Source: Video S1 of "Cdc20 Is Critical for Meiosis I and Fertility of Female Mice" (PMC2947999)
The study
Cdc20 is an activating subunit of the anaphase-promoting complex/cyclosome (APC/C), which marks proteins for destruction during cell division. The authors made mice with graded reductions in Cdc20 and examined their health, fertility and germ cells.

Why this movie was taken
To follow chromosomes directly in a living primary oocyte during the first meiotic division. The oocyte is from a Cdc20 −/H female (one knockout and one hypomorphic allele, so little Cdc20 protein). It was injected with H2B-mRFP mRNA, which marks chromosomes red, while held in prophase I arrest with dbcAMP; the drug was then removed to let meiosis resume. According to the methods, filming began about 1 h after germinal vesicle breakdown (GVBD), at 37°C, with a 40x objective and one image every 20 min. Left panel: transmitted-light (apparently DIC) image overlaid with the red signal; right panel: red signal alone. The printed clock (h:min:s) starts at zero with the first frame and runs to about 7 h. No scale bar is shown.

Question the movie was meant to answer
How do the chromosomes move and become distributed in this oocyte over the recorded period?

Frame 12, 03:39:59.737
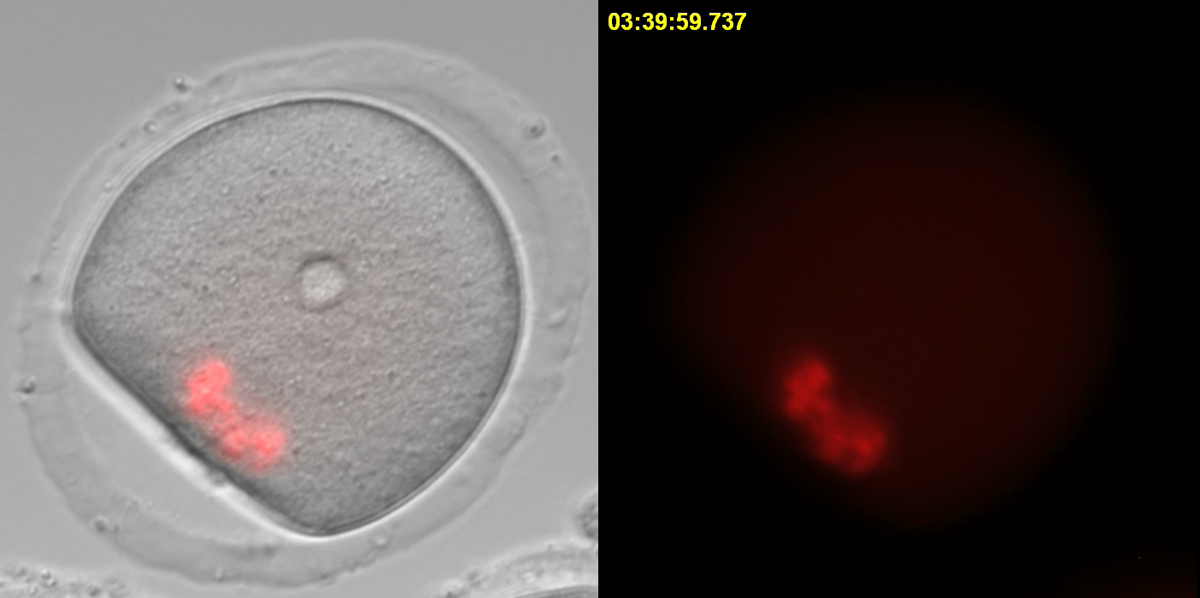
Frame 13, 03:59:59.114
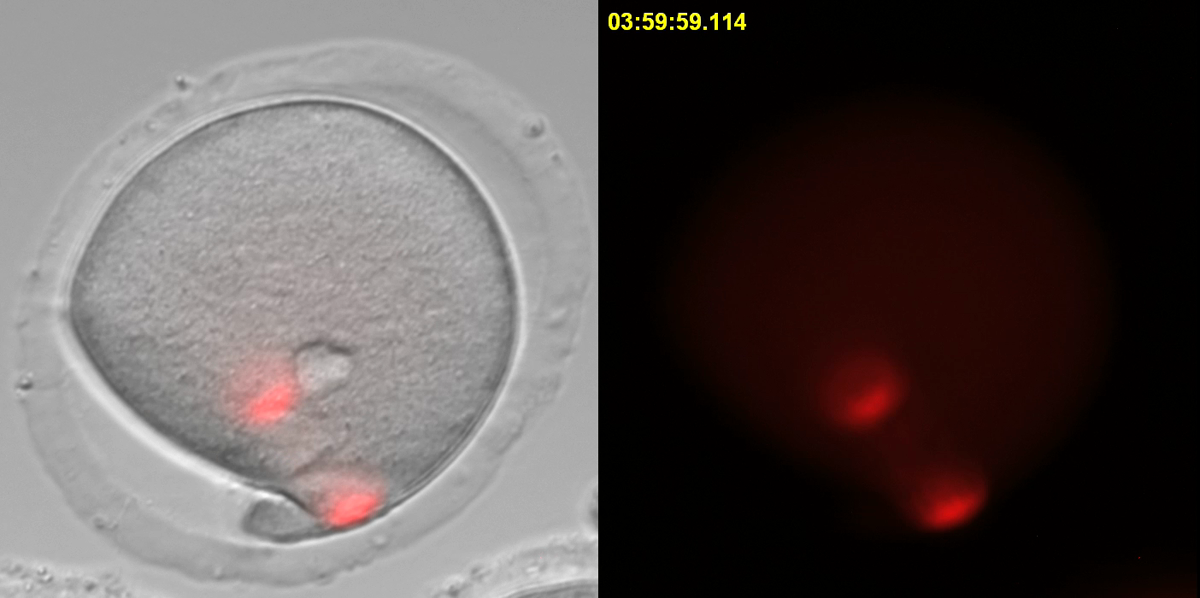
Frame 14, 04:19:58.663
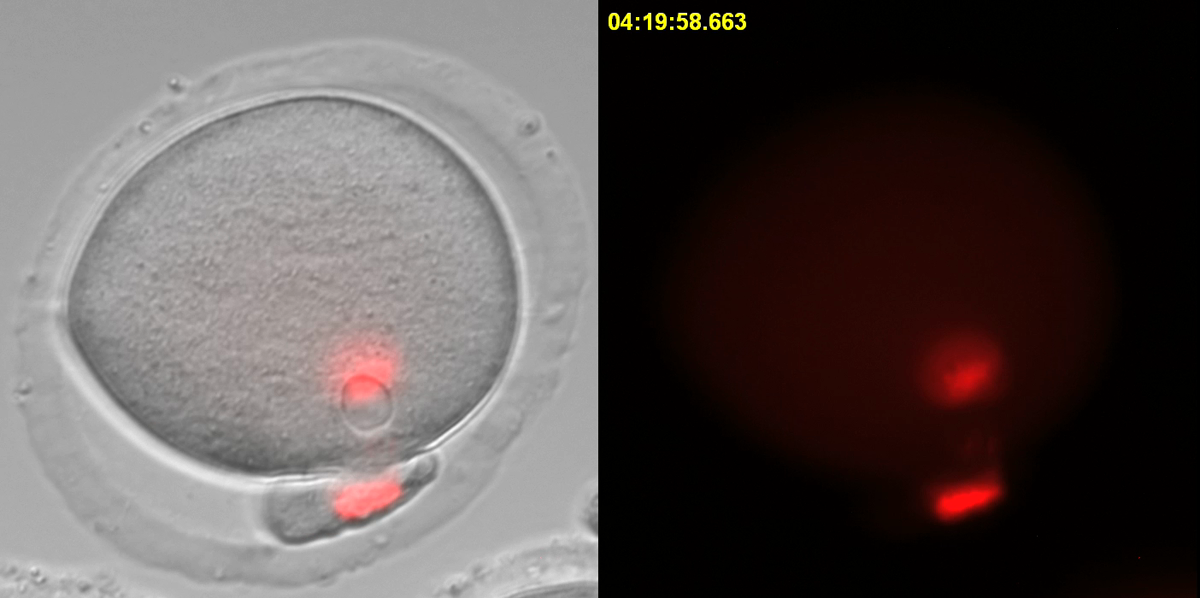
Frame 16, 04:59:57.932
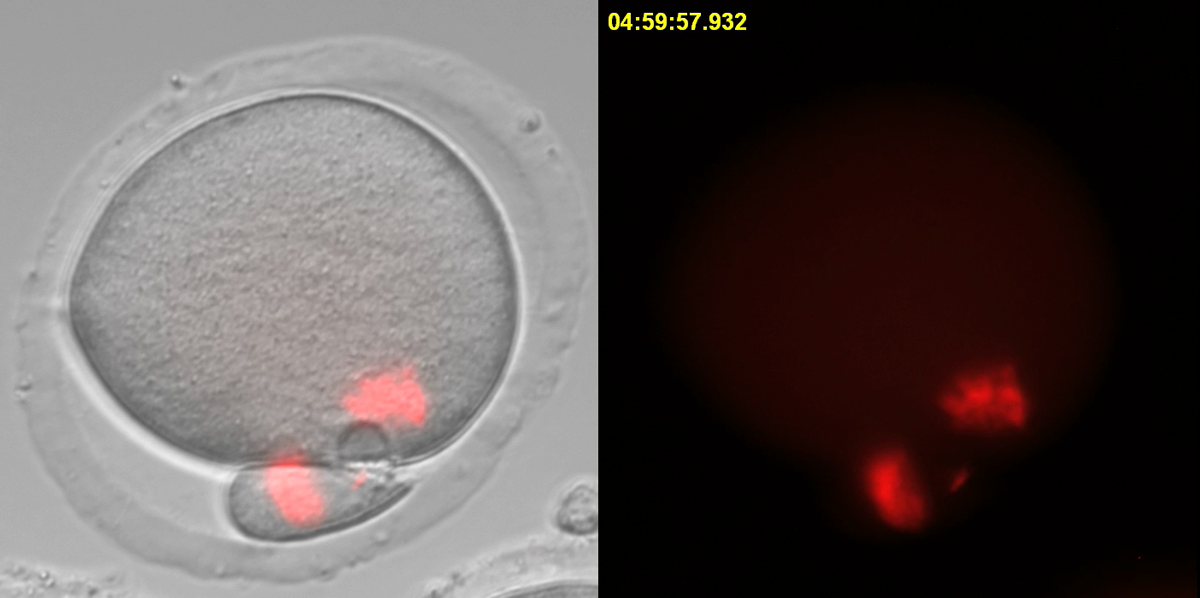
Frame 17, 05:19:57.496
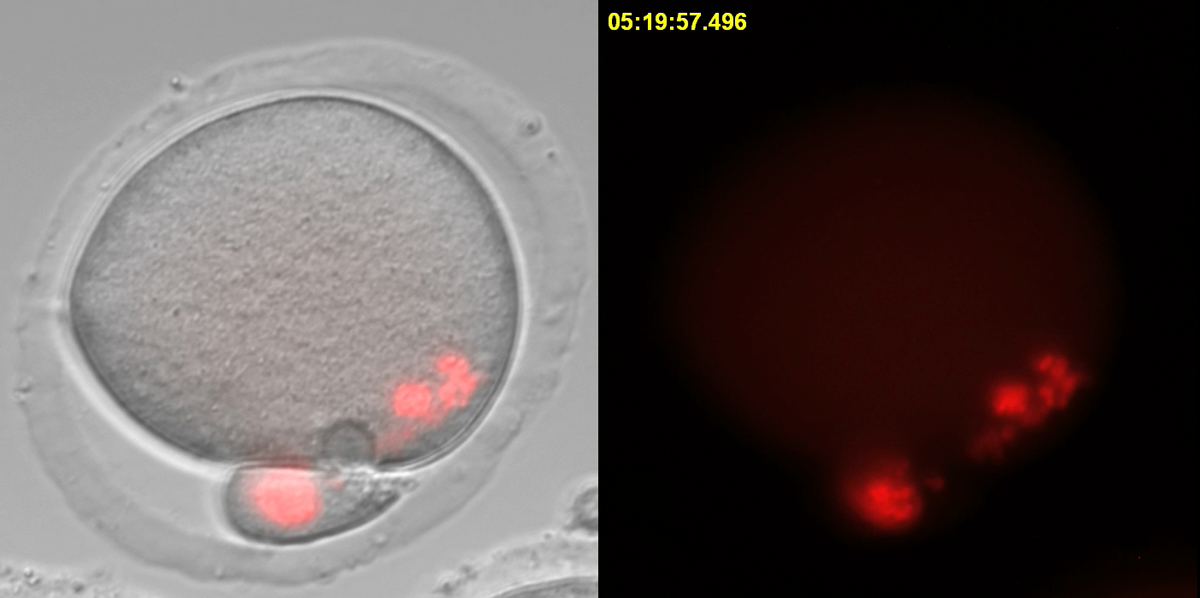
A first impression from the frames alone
The inclusion enters the gap between the parting homolog sets and lies beside the lagging chromatin. Seen: the inclusion is beside the inner set at 4 h, between the two sets at 4 h 20 min, and at the polar-body neck at 4 h 40 min to 5 h. The streaks and then the stray body lie next to it in projection. The notes treat the inclusion and the lagging chromatin separately. Inference: a large vacuole-like body in the midzone could obstruct or deflect a chromosome or distort the midbody, a local mechanical cause of lagging that does not need low Cdc20. Alternatively, the same flow or furrow closure could sweep both to the neck, or they could lie at different depths. The second mutant oocyte mentioned in the summary also leaves chromatin between its sets, so the inclusion cannot explain every case unless that oocyte has one too.

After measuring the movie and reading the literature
Bubble passes stray chromosomes; cause untested
In one dividing mouse egg a growing round bubble drifts to the neck of the forming polar body beside stray chromosomes, but a second egg had stray chromosomes with no comparable bubble near them, so the bubble is not needed for the error; whether it made this one worse cannot be tested here.

What cannot be settled comes first. A causal role for the inclusion needs depth, spindle labelling, and lagging rates in oocytes with and without inclusions. None exists here: one oocyte, widefield images, one frame per 20 min, no wild-type movie.

What is seen, in 1 of 1 oocyte: a round body sits near the cell centre through metaphase, lies beside the inner set at 4 h, is near the axis in the inner part of the gap at 4 h 20 to 5 h, and ends at the polar-body neck. It is never midway between the sets until 5 h 20. At 4 h 20 it overlaps the inner set in projection. Stray chromatin lies just outside it, the nearest pieces 1.1-1.9 radii from its centre. The first reader's description therefore mostly holds.

The order of events is less decisive than it looks. At 3 h 40 the gap is strongly filled while the body is 129 px away, but this is early anaphase and may be normal. At 4 h the faint haze between the sets is hardly brighter than the inner set's own glow on its far side, so it cannot be counted as lagging. The first clear streaks appear when the body is already near the axis. Timing does not exclude an effect.

The useful evidence is the second mutant oocyte. It shows a clear bridge and later stray clumps, yet no comparable body near its spindle, only at most a faint deep ring. The body is thus not necessary for lagging: 1 of 1 other movie. The paper reports three or more lagging chromosomes in about half of 16 mutants and about a tenth of 18 controls, and its '1 lagging chromosome' still has no such body.

I judge the body a bystander, at about 75%. The spindle and midzone are known to move towards the cortex after anaphase onset in mouse oocytes, and unseparated chromosomes can be trapped in the furrow without an obstacle. A focus change hints that body and chromosomes differ in depth, but one frame contradicts it. The body grows from about 32 to 58 px, favouring a vacuole over an inert droplet; identity is inference.

Another non-mechanical contributor is age: the source used 3-4-week-old mice, and a preprint reports frequent lagging in juvenile oocytes, although the source's controls lagged little.

The nearest opened precedent is membrane ensheathing of misaligned chromosomes in cultured cells. What remains new is one sighting. A local worsening effect stays possible at about 10%; interest is low.

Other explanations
A. The inclusion starts the lagging by obstruction (about 8%). For: nearly on axis at f14-f15, clear streaks begin then, strays at 1.1-1.9 radii. Against: filled gap at f12 with the inclusion far off; overlap with the inner set; S2 lags without it.

B. It does not start lagging but deflects a laggard or distorts the neck (about 12%). For: pressed against the furrow at f16-f18 with the stray body just beyond. Against: the polar body forms; S2 also keeps stray clumps near the neck; no depth data.

C. Projection: the inclusion lies above or below the spindle (about even; compatible with bystander). For: overlap, and opposite focus change f14 to f15. Against: one frame pair; f16 does not fit.

D. Identity: oil droplet rather than vacuole (about 15%). For: injected oocytes cultured under paraffin oil. Against: about 1.8-fold diameter growth, although fusion could do that.

E. Non-mechanical cause other than Cdc20: strong cohesion in juvenile oocytes. The source used 3-4-week-old mice; a preprint gives 92.2% lagging at 3 weeks against 15.1% at 3 months. Against as sole cause: the source's +/+ controls lagged far less.

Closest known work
Nearest opened: PMC9066052 (passages). Membranes ensheath misaligned chromosomes in human mitotic cells and promote missegregation; clearing them rescues. Same: membrane hinders chromosomes. Differs: ER sheets, mitosis, misaligned chromosomes. Left as new: only the sighting of one large vacuole-like body in the closing midzone of one meiosis I oocyte; no mechanism.

PMC2947999 (source, opened): same oocyte and lagging; inclusion not described in what I read.
PMC6168559 (opened): mouse spindle and midzone move about 8-9 um after anaphase onset; unsegregated chromosomes are trapped in the furrow. No obstacle.
PMC13192740 (opened, a check, preprint): frequent anaphase I lagging in juvenile mouse oocytes from excess cohesion. No inclusion.
PMC13692239 (abstract only, not opened): organelle volume hypothesised to push the C. elegans spindle outward.

Ten searches of titles and abstracts found no paper linking an oocyte vacuole in the midzone to lagging; this does not prove absence.

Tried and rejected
The claim that lagging at f13 precedes the inclusion's entry was in my first draft. A halo test removed it: the f13 haze is hardly above the inner set's own glow. The halo test found S2's visible bridge (excess 21-47 at f15) and main f15 streaks (28-30), but missed the f16 stray body (excess -9 to 8), which lies outside its search window; a check does find it (109 against about 40).
Automatic circle fitting failed in f15 and f18-f22 (38-78 px), so hand centres and vertical profiles were used.
Ring search: main positive control 15.4-18.5, S2 hits up to 14.9, so it does not separate cleanly; S2 absence rests on viewing.
Focus comparison kept as suggestive. A first sharpness script failed. Flow not measured.

